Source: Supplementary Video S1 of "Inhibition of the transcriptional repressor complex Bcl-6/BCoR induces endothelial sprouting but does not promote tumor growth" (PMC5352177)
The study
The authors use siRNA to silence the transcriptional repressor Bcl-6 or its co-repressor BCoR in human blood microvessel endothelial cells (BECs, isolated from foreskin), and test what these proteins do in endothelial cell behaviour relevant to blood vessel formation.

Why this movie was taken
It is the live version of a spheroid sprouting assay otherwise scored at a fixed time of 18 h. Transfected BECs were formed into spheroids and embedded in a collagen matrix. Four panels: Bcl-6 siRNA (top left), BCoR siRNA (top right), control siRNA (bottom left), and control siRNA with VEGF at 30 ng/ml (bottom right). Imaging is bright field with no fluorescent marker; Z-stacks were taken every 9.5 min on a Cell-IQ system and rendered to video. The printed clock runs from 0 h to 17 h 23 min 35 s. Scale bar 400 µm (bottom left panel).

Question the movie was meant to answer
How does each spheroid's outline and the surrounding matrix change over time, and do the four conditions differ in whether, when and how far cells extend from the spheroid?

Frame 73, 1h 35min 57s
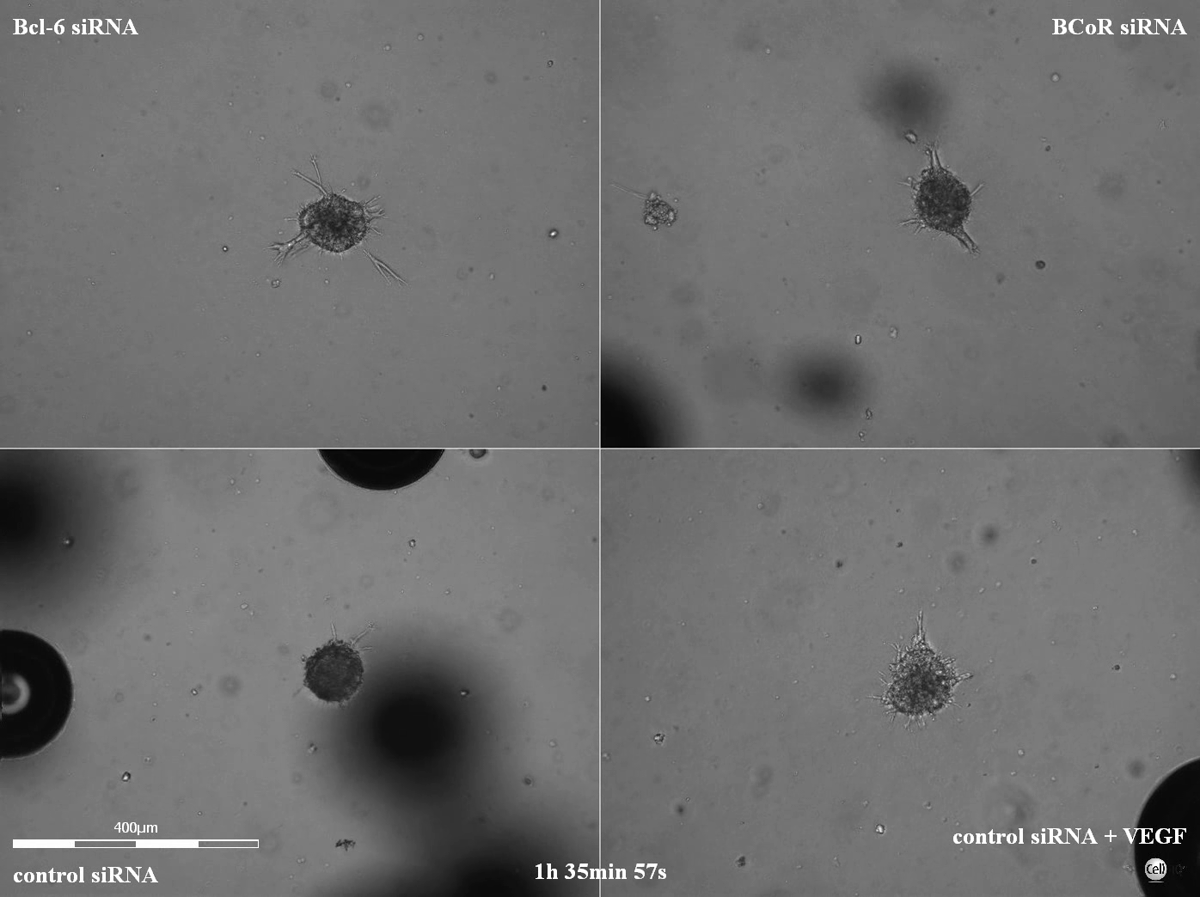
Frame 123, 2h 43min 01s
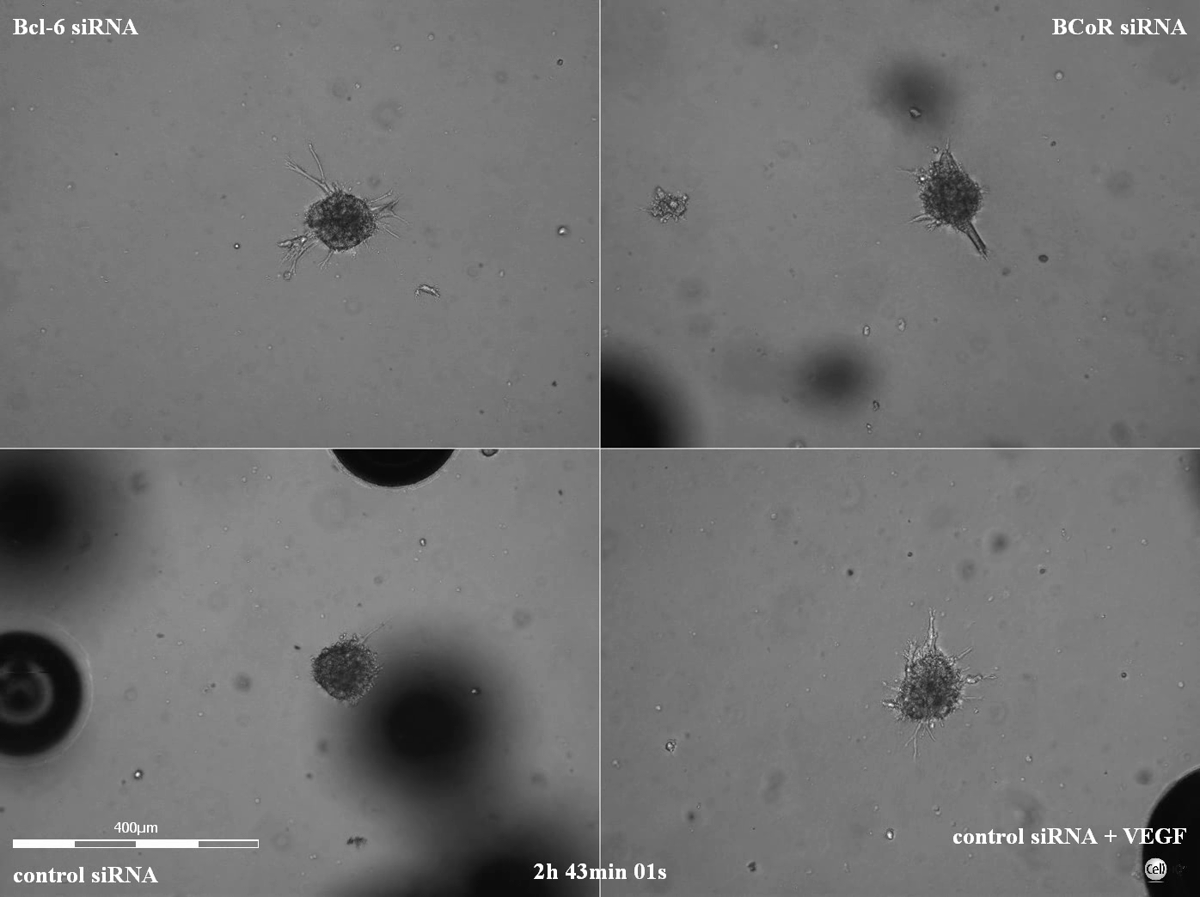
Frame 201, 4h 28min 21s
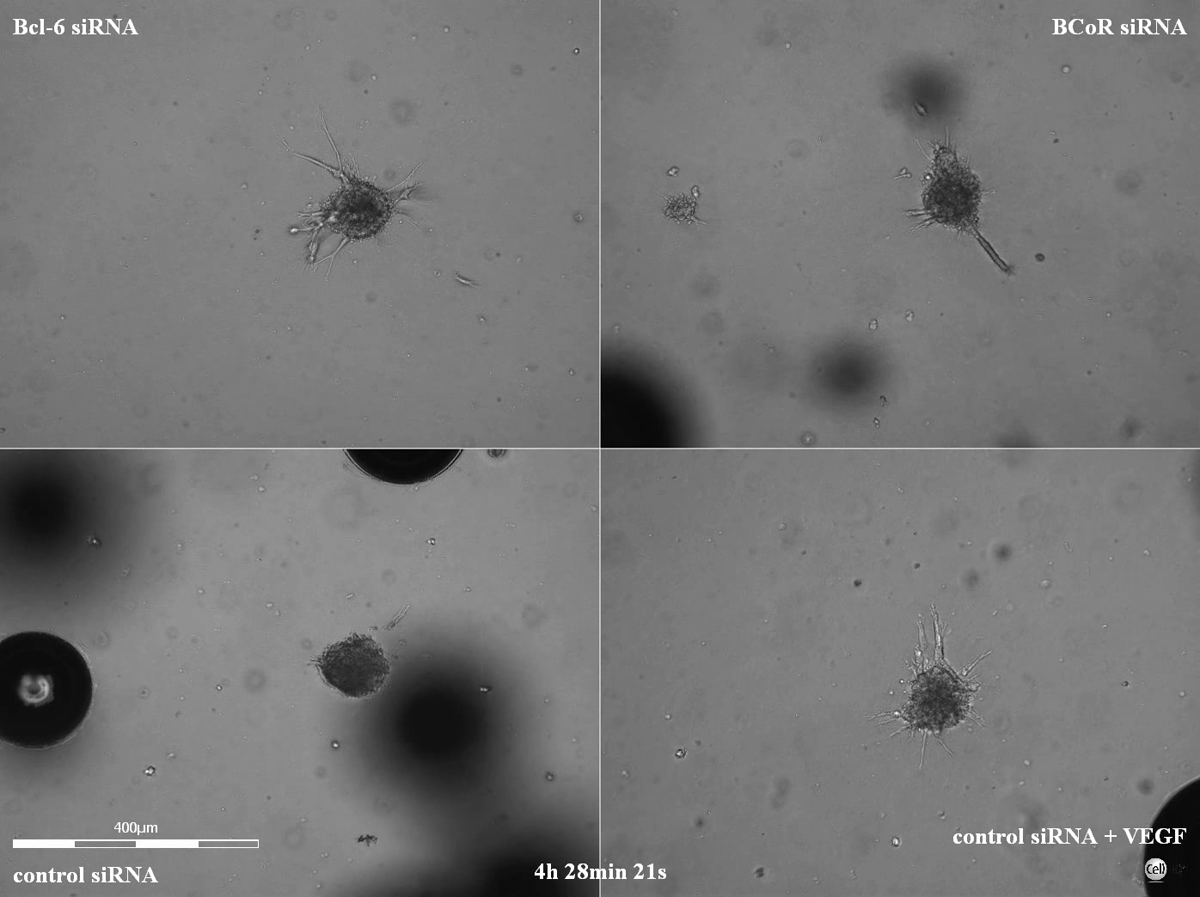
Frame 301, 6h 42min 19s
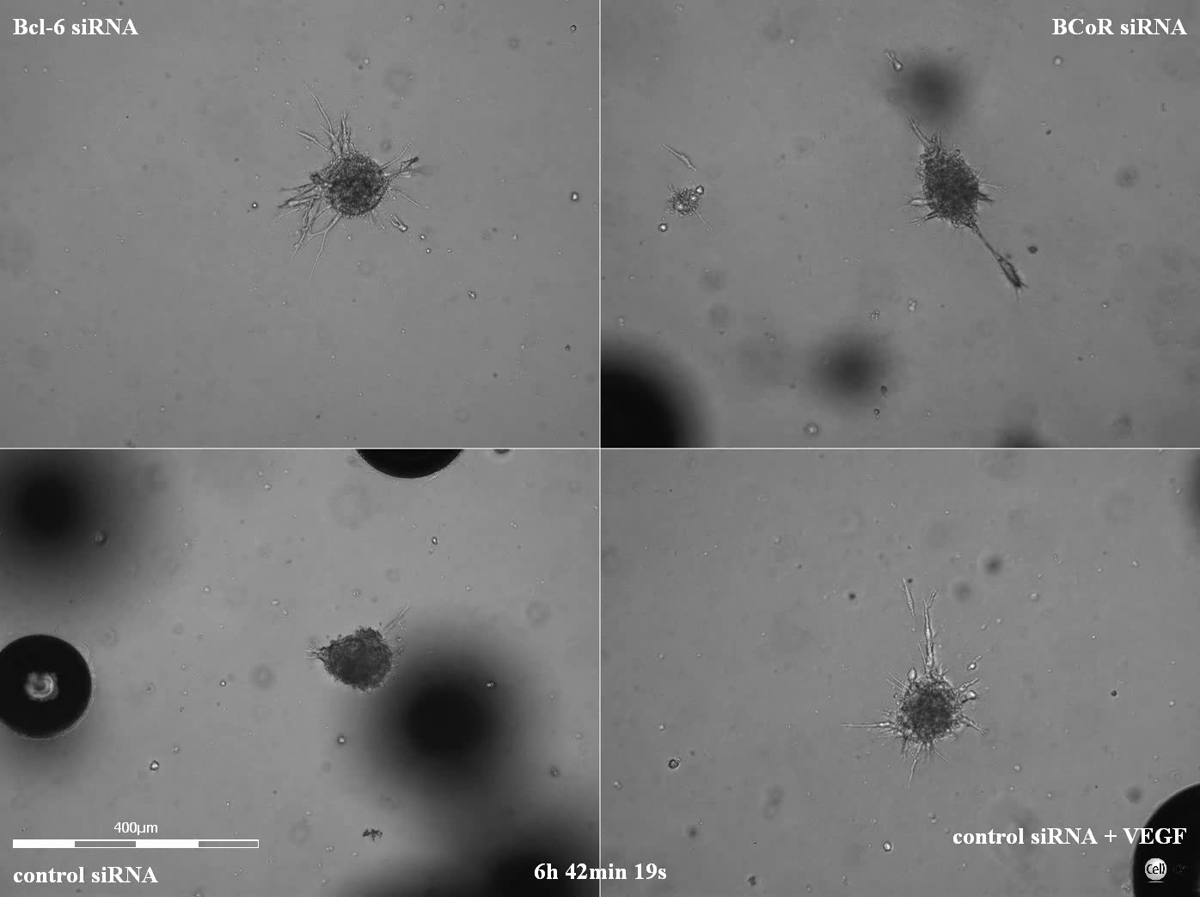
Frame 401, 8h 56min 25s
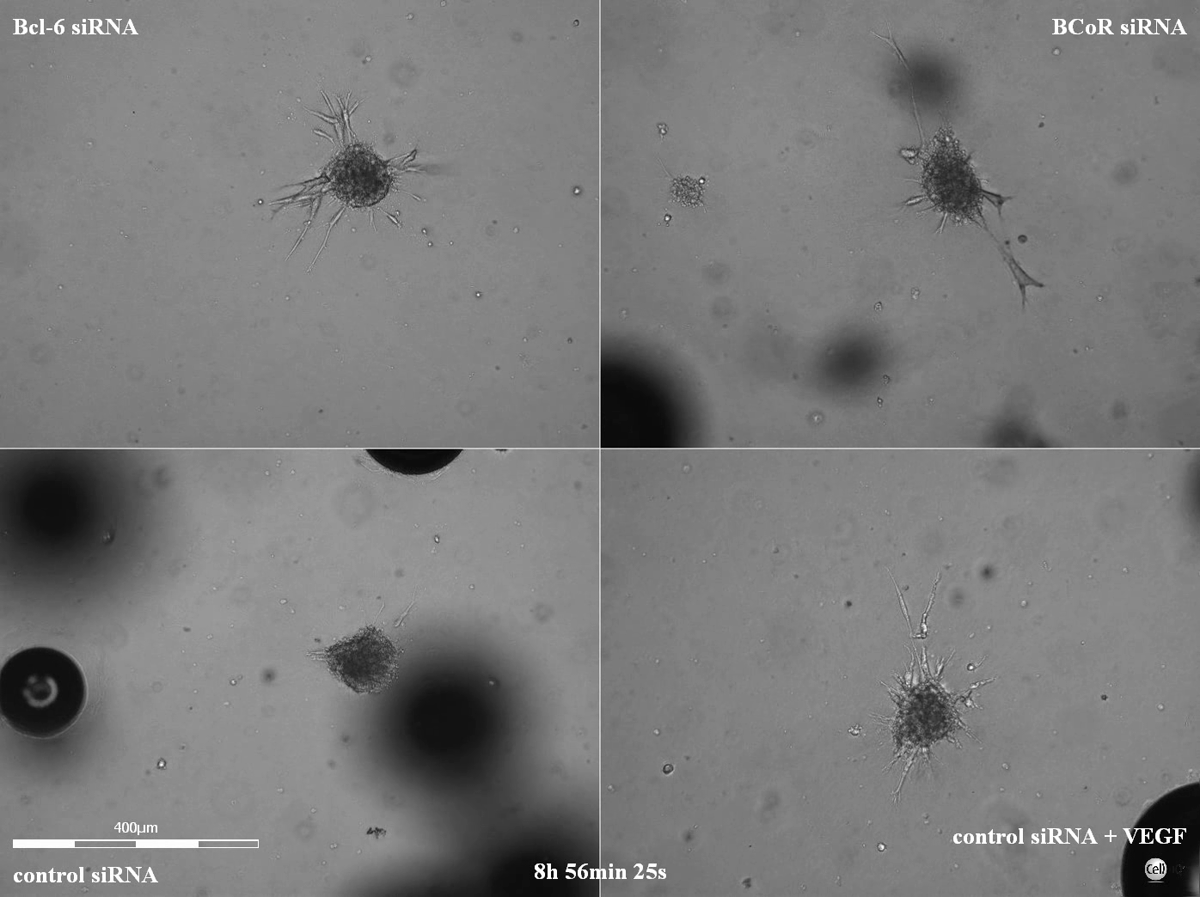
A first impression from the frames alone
A detached Bcl-6-silenced cell reverses, crosses about 100 µm back to its spheroid, then heads out again. Seen: the cell stands about 130 µm out at 2h43, moves about 30 µm farther by 4h28, turns and moves inward fastest near 5h06-5h35, rounds at the spheroid edge near 8h and extends outward again by about 8h16. A small cell that left the BCoR-silenced flank also returns, by about 6h13. Established: sprout models describe leaders and followers exchanging places inside a sprout; a leader that leaves and comes back is much less discussed. Inference: the spheroid may attract its own escaped cells through collagen fibres aligned by its pull, a secreted cue, or a thin membrane tether invisible in bright field. If so, reach scored at a fixed 18 h misses cells that went out and returned.

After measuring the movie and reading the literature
A stray vessel cell returns along its track
One human blood-vessel cell left its cell ball, travelled about 185 µm away, split off a small crawling piece, came back along almost the same path to within about 20 µm of the ball and then stretched outward again; one such event cannot show whether the ball drew it back or the cell simply reversed.

What cannot be tested comes first. This is one returning cell, in one spheroid, in one movie. Collagen, membranes and nuclei are not labelled, and there are too few detached cells to ask whether turns are biased towards the spheroid. The cause is therefore open.

The event itself is real. In the Bcl-6 siRNA panel an endothelial cell leaves the lower-right flank, stands 136 µm from the spheroid edge at 2h43 and about 185 µm out at 4h09, comes back about 155 µm by 8h00 and extends outward again. A static dot in the same frame varied by 2.2 µm. The first reader underestimated the journey and put the turn a little late. The cell did not rejoin; it rounded up roughly 20 µm short of the edge.

The reader missed the turn's companion event. Between 3h58 and 4h17, in slightly defocused frames, the body separates: the larger part returns, a small piece continues outward, later turns inward from 309 to 248 µm, then outward to 275 µm. Another piece shed near 6h04 rests three hours, then crawls outward. They may be nucleus-free fragments, or one may be a small cell.

I favour ordinary reversal along the cell's own track. The return lies a median 3.0 µm from the outbound path but 10.9 µm from a straight line to the spheroid centre. Only 1 of 3 moving bodies on this radius came back near the spheroid, and the cell then turned outward. Against my reading, 23 of 25 return steps were inward, the net heading was within 7 degrees of the centre, and in the middle of the return the straight line fits about as well. Attraction through the matrix, known between endothelial cells, predicts almost the same route, so it is unproven but not excluded. Bodies in the BCoR top and VEGF panels seem to move away, judged by eye. A shorter BCoR return may be merging or loss of focus.

The paper reports none of this. It cites the movie for sprouting over time and scores fixed spheroids at 18 h. The nearest work shows endothelial U-turns inside sprouts and back-and-forth movement of single cells and ruptured cytoplasts in 3D matrix. What remains new is the setting: a fully detached endothelial cell coming nearly back to its own spheroid, once. An 18 h endpoint does miss this one excursion; its effect on scored sprout length was not measured. Deciding the cause needs many detached cells, with nuclear, membrane and collagen imaging in 3D.

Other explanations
1. Attraction by the spheroid, through matrix tension or a secreted cue (about 25%). For: persistent, centre-directed run; endothelial cells approach each other through deformable fibres (PMC10797481) and spheroid-aligned collagen guides microvascular cells (PMC4773852). Against: of 3 moving bodies on this radius only 1 came back near the spheroid; the cell left again; the BCoR top cell and VEGF top bodies appear to move away (by eye, drift not removed). Because out and back lie on one radial line, attraction and reversal predict nearly the same route.
2. Thin membrane tether (about 10%). For: long inner process at 1h06-2h32; faint lines near 5h05-5h24. Against: no continuous line seen at the turn (4h09-4h39), and those frames are partly defocused. A tether below resolution is not excluded.
3. Outgoing and returning bodies differ (about 8%). For: two bodies at 0h48, and the split at 3h58-4h17 falls in defocused frames where segmented area swings (269, 185, 245, 217, 234, 194 px). Against: the larger part is followed at every step. Whether the outgoing body was one cell or two is open; division is less likely (no clear mitotic rounding, very unequal parts, several other pieces shed, fewer S-phase cells after silencing).
4. Drift or splicing artefact (<2%): excluded by the static dot.

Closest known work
Nearest: PMC6594931 (Takubo 2019; opened): in mouse aortic sprouts 3-6 of 11-25 endothelial cells per branch make U-turns back to the base, and isolated branches show to-and-fro movement. Same: endothelial cells go out, turn and come back along a line. Differs: those cells stay in a multicellular branch.
PMC9395190 (Godeau 2022; opened): single cells in 3D cell-derived matrix move back and forth; ruptured protrusions form nucleus-free cytoplasts that reverse about every 36 min. Same: a piece breaks off, moves alone and reverses. Differs: matrix, confirmed lack of nucleus, shorter period.
PMC10797481 (opened) and PMC4773852 (opened): matrix-borne attraction of endothelial cells; no leave-and-return case in passages read.
PMC4013117 (opened): detached cells counted as a class around endothelial spheroids; no return in passages read.
PMC12784968 (opened): cells escape KRAS-mutant endothelial spheroids; no return in passages read.
Left as new: one detached human endothelial cell returning nearly to its own spheroid. Searches in checks gave no direct match in titles or openings; full texts beyond those listed were not read.

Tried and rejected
Drift: rejected (static dot R SD 2.2 µm). Own track versus straight line to the centre: own track fits better overall, but not clearly in the middle of the return, so this does not settle the cause. Visible tether at the turn: not found. First track of piece A lost it at 6h23-8h26; redone and checked by overlay. Size of piece A by thresholding failed (zero), so no diameter is claimed. Two 'dots' in a check started on the cell itself and were discarded. Return-bias statistic not attempted: one spheroid per condition, few detached cells. Bodies in the BCoR and VEGF panels were judged by eye only.

